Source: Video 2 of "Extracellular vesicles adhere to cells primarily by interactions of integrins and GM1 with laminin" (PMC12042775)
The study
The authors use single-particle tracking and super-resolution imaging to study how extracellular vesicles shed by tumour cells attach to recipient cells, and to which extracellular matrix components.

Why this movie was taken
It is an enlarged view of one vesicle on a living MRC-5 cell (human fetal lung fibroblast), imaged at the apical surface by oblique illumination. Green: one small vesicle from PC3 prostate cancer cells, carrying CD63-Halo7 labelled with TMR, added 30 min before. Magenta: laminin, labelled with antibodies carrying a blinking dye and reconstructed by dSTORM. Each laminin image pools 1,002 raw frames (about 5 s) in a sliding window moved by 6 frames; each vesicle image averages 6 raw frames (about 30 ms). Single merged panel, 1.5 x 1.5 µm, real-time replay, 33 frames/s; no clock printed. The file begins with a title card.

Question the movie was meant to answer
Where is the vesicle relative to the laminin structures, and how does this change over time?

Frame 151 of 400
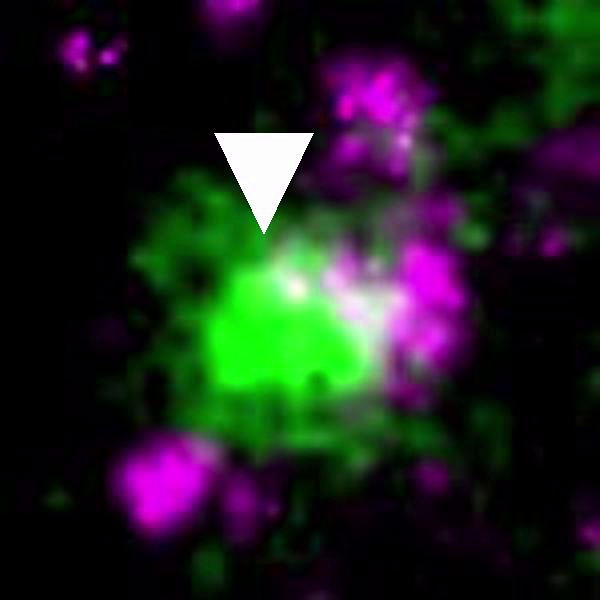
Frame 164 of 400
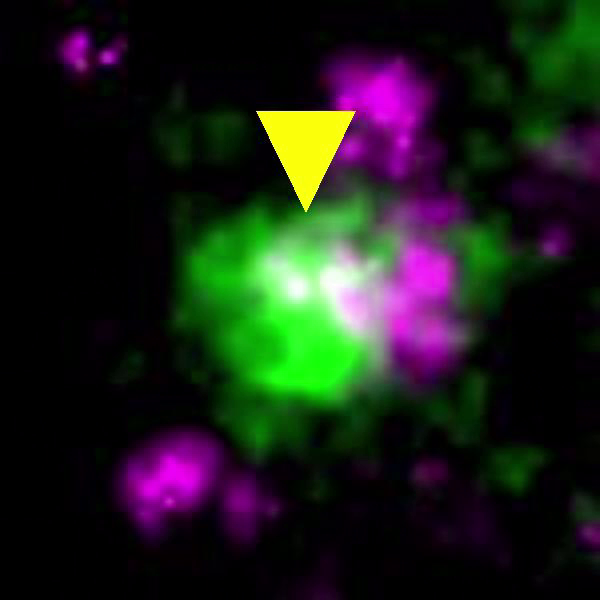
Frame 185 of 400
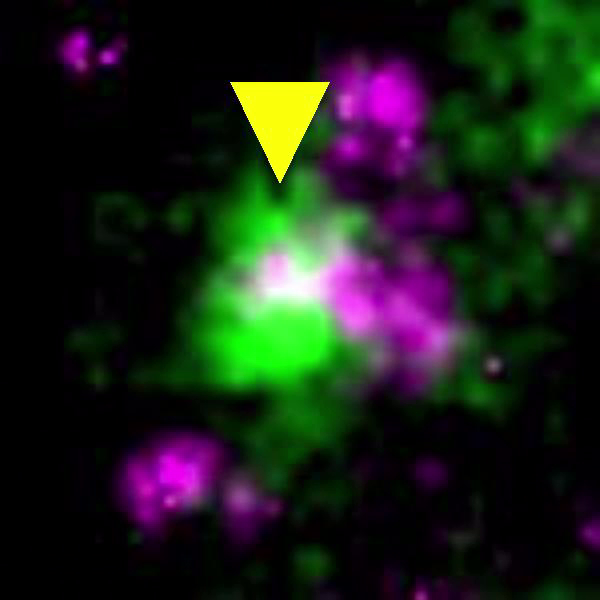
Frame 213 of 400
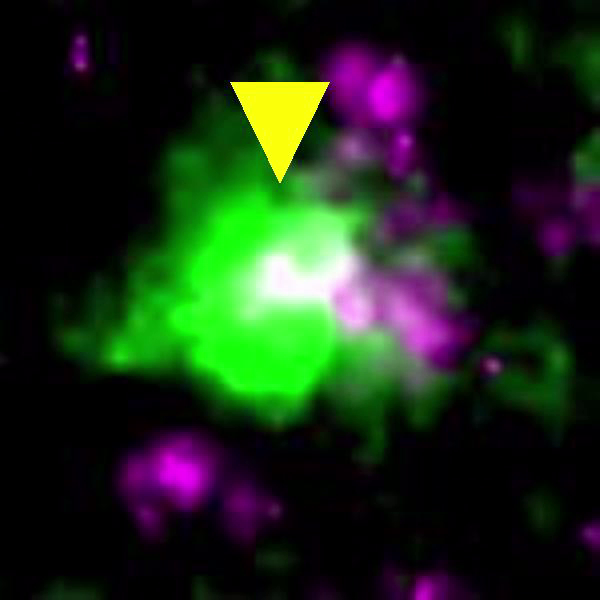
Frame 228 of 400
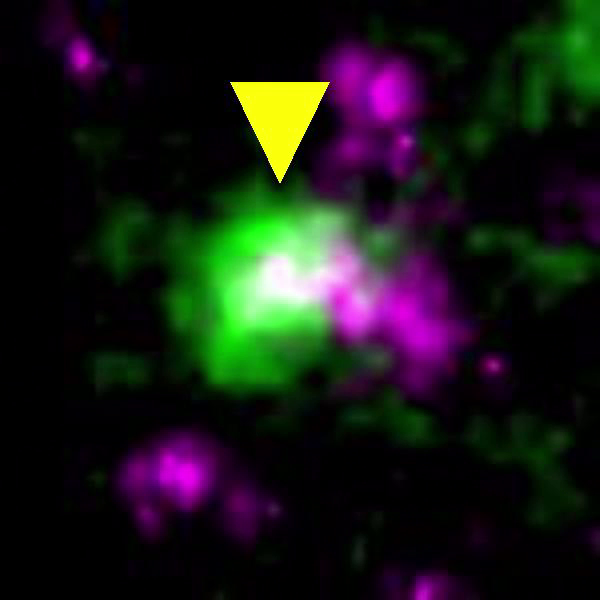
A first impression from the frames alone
Slow, nearly one-way vesicle transit past stationary laminin, at a speed within the range of cortical actin flow. Seen: the CD63 spot and the authors' arrowhead shift almost steadily in one direction across the laminin arm, by roughly 250-280 nm in about 7 s (tens of nm/s). The flanking and upper laminin patches hold their places, so field drift does not explain it. Known: vesicles tethered to fixed matrix should jiggle about a point, whereas surface receptors coupled to the actin cortex in fibroblasts can move at tens of nm/s. Inference: the vesicle may be bound to laminin and to a moving cell-surface receptor at once, so that the cell pulls it off the laminin. The background does not consider this. One short track cannot exclude slow confined diffusion that happens to look directed.

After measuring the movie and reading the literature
Vesicle shifts 250 nm off its laminin patch
One tumour vesicle on a living fibroblast really does shift about a quarter of a micrometre away from a laminin patch in seven seconds, but this single track cannot tell slow wandering from being carried, and no similar transit was seen for 11 other trackable vesicles.

The cause of this motion cannot be tested with the available movies: none has an actin marker, cell axis or inhibitor. What can be tested is whether the vesicle moves, and how.

It does move. Fitted to unsaturated green pixels, the single vesicle shifts about 250 nm along one image axis during frames 151-380, and the authors' arrowhead follows. Most laminin landmarks do not share the motion. Two overlapping spots bleaching in turn fit worse than one moving spot, in a test that recognised synthetic examples of both.

The motion is neither steady nor straight. The vesicle shifts in the first second, rests until about 2.4 s, moves at about 73 nm/s until 5.2 s and then slows. On the other axis it goes about 75 nm out and returns. A random walk with D of 0.0006-0.001 um2/s and 20 nm noise is a plausible fit, and its pause-run-pause shape is ordinary for such walks. Against this, a drift term helps on the moving axis to a degree reached by about 1% of walks, and a true 40 nm/s drift would give just this improvement. Because the axis was chosen afterwards and the example was chosen for display, I treat this as suggestive only.

No equivalent transit occurs among 11 trackable vesicles in three companion movies: ten remain within about 130 nm and one roams widely. One dim spot in the collagen movie does drift at 28 nm/s; another follows a slow shift of the whole matrix.

'Stationary laminin' is partly built in, since each image pools 5 s. The central patch's last burst of label falls near 3.2 s, during the vesicle's move, so the growing gap combines vesicle movement with loss of that patch.

The source paper plots this event in Fig. 6E and says vesicles and matrix move slowly on the membrane; I found no analysis of direction, speed or actin. The same group proposes that laminin bridges vesicle and recipient integrins. Slow drift and actin-driven transport of surface-bound particles at tens of nm/s are known for viruses, and stop-and-go motion for large vesicles on neurons. What is left as new is one small vesicle's path off super-resolved laminin.

I commit to slow interrupted diffusion (about 0.48), with actin-coupled drift the main rival (about 0.34). Long tracks of many vesicles compared with actin flow, with and without actin inhibition, would decide.

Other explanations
1) Directed drift by coupling to cortical actin through a laminin-bridged or direct receptor (about 0.34). For: the LR above; 73 nm/s in the ramp is near 0.08 um/s for a drifting virus particle and 1.6-2.9 um/min (27-48 nm/s) for HPV; the same group reports integrin b1 recruited beneath sEVs and proposes a laminin bridge. Against: pauses, x return, 0 of 11 equivalents; actin not seen.
2) Hop between neighbouring binding sites or membrane compartments (about 0.09). For: two plateaus. Against: transfer takes about 2.8 s; the shape is not diagnostic; no laminin seen at the second site.
3) Local membrane, matrix or protrusion movement (about 0.06). For: whole ECM fields shift 35 nm (Video 3) and 46-50 nm (Video 4) in 8 s, at most 7 nm in Video 1. Against: too slow, and local landmarks here do not follow.
4) Stage drift, bleed-through or two overlapping spots bleaching unequally (under 0.03).
Caveat on 'stationary laminin': each image pools 5 s, so fast motion is hidden. The centre patch's large loss at 5.67 s is 5.0 s after its rise at 0.67 s, so with mid-window synchronisation its last burst was near 3.2 s, during the ramp. Label fading or laminin loss adds to the apparent separation.

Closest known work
Nearest: PMC2518865 (opened by keyword): HPV particles on HeLa show confinement, confinement with slow drift (D<0.001 um2/s) and actin-driven directed motion, with inhibitors; laminin-5 binding is cited. Same kind of surface motion; differs in being a virus with many longer tracks. PMC11903687 (opened by keyword): same group, single PC3 sEVs, integrin b1 recruited beneath them, laminin-bridge model; no directed lateral motion in the passages read. PMC2777510 (opened by keyword): review of diffusion, actin drift and confinement for surface viruses, including integrin and GM1 users. PMC8275823 (opened by keyword): large astrocyte EVs move stop-and-go on neurons at 0.011-0.412 um/s, with cytoskeletal inhibitors. PMC5299216 (abstract opening only): beads moved rearward on 3T3 lamellipodia. Left as new: only one small vesicle's measured path off super-resolved laminin.

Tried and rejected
Field drift: most landmarks stay put. Two fixed emitters with one bleaching: worse at fixed and free sites, with synthetic controls. Dye bleed-through as the laminin signal: the centre patch does not follow the vesicle. Plateau-ramp-plateau or MSD contrast as proof of hopping or transport: random walks match. Absence of co-drift as disproof of drift: not used, because the drift test has only 53-73% power at this D. First companion-movie run failed on scale-bar detection; rerun at 10 nm/px, bar 200 px = 2 um.

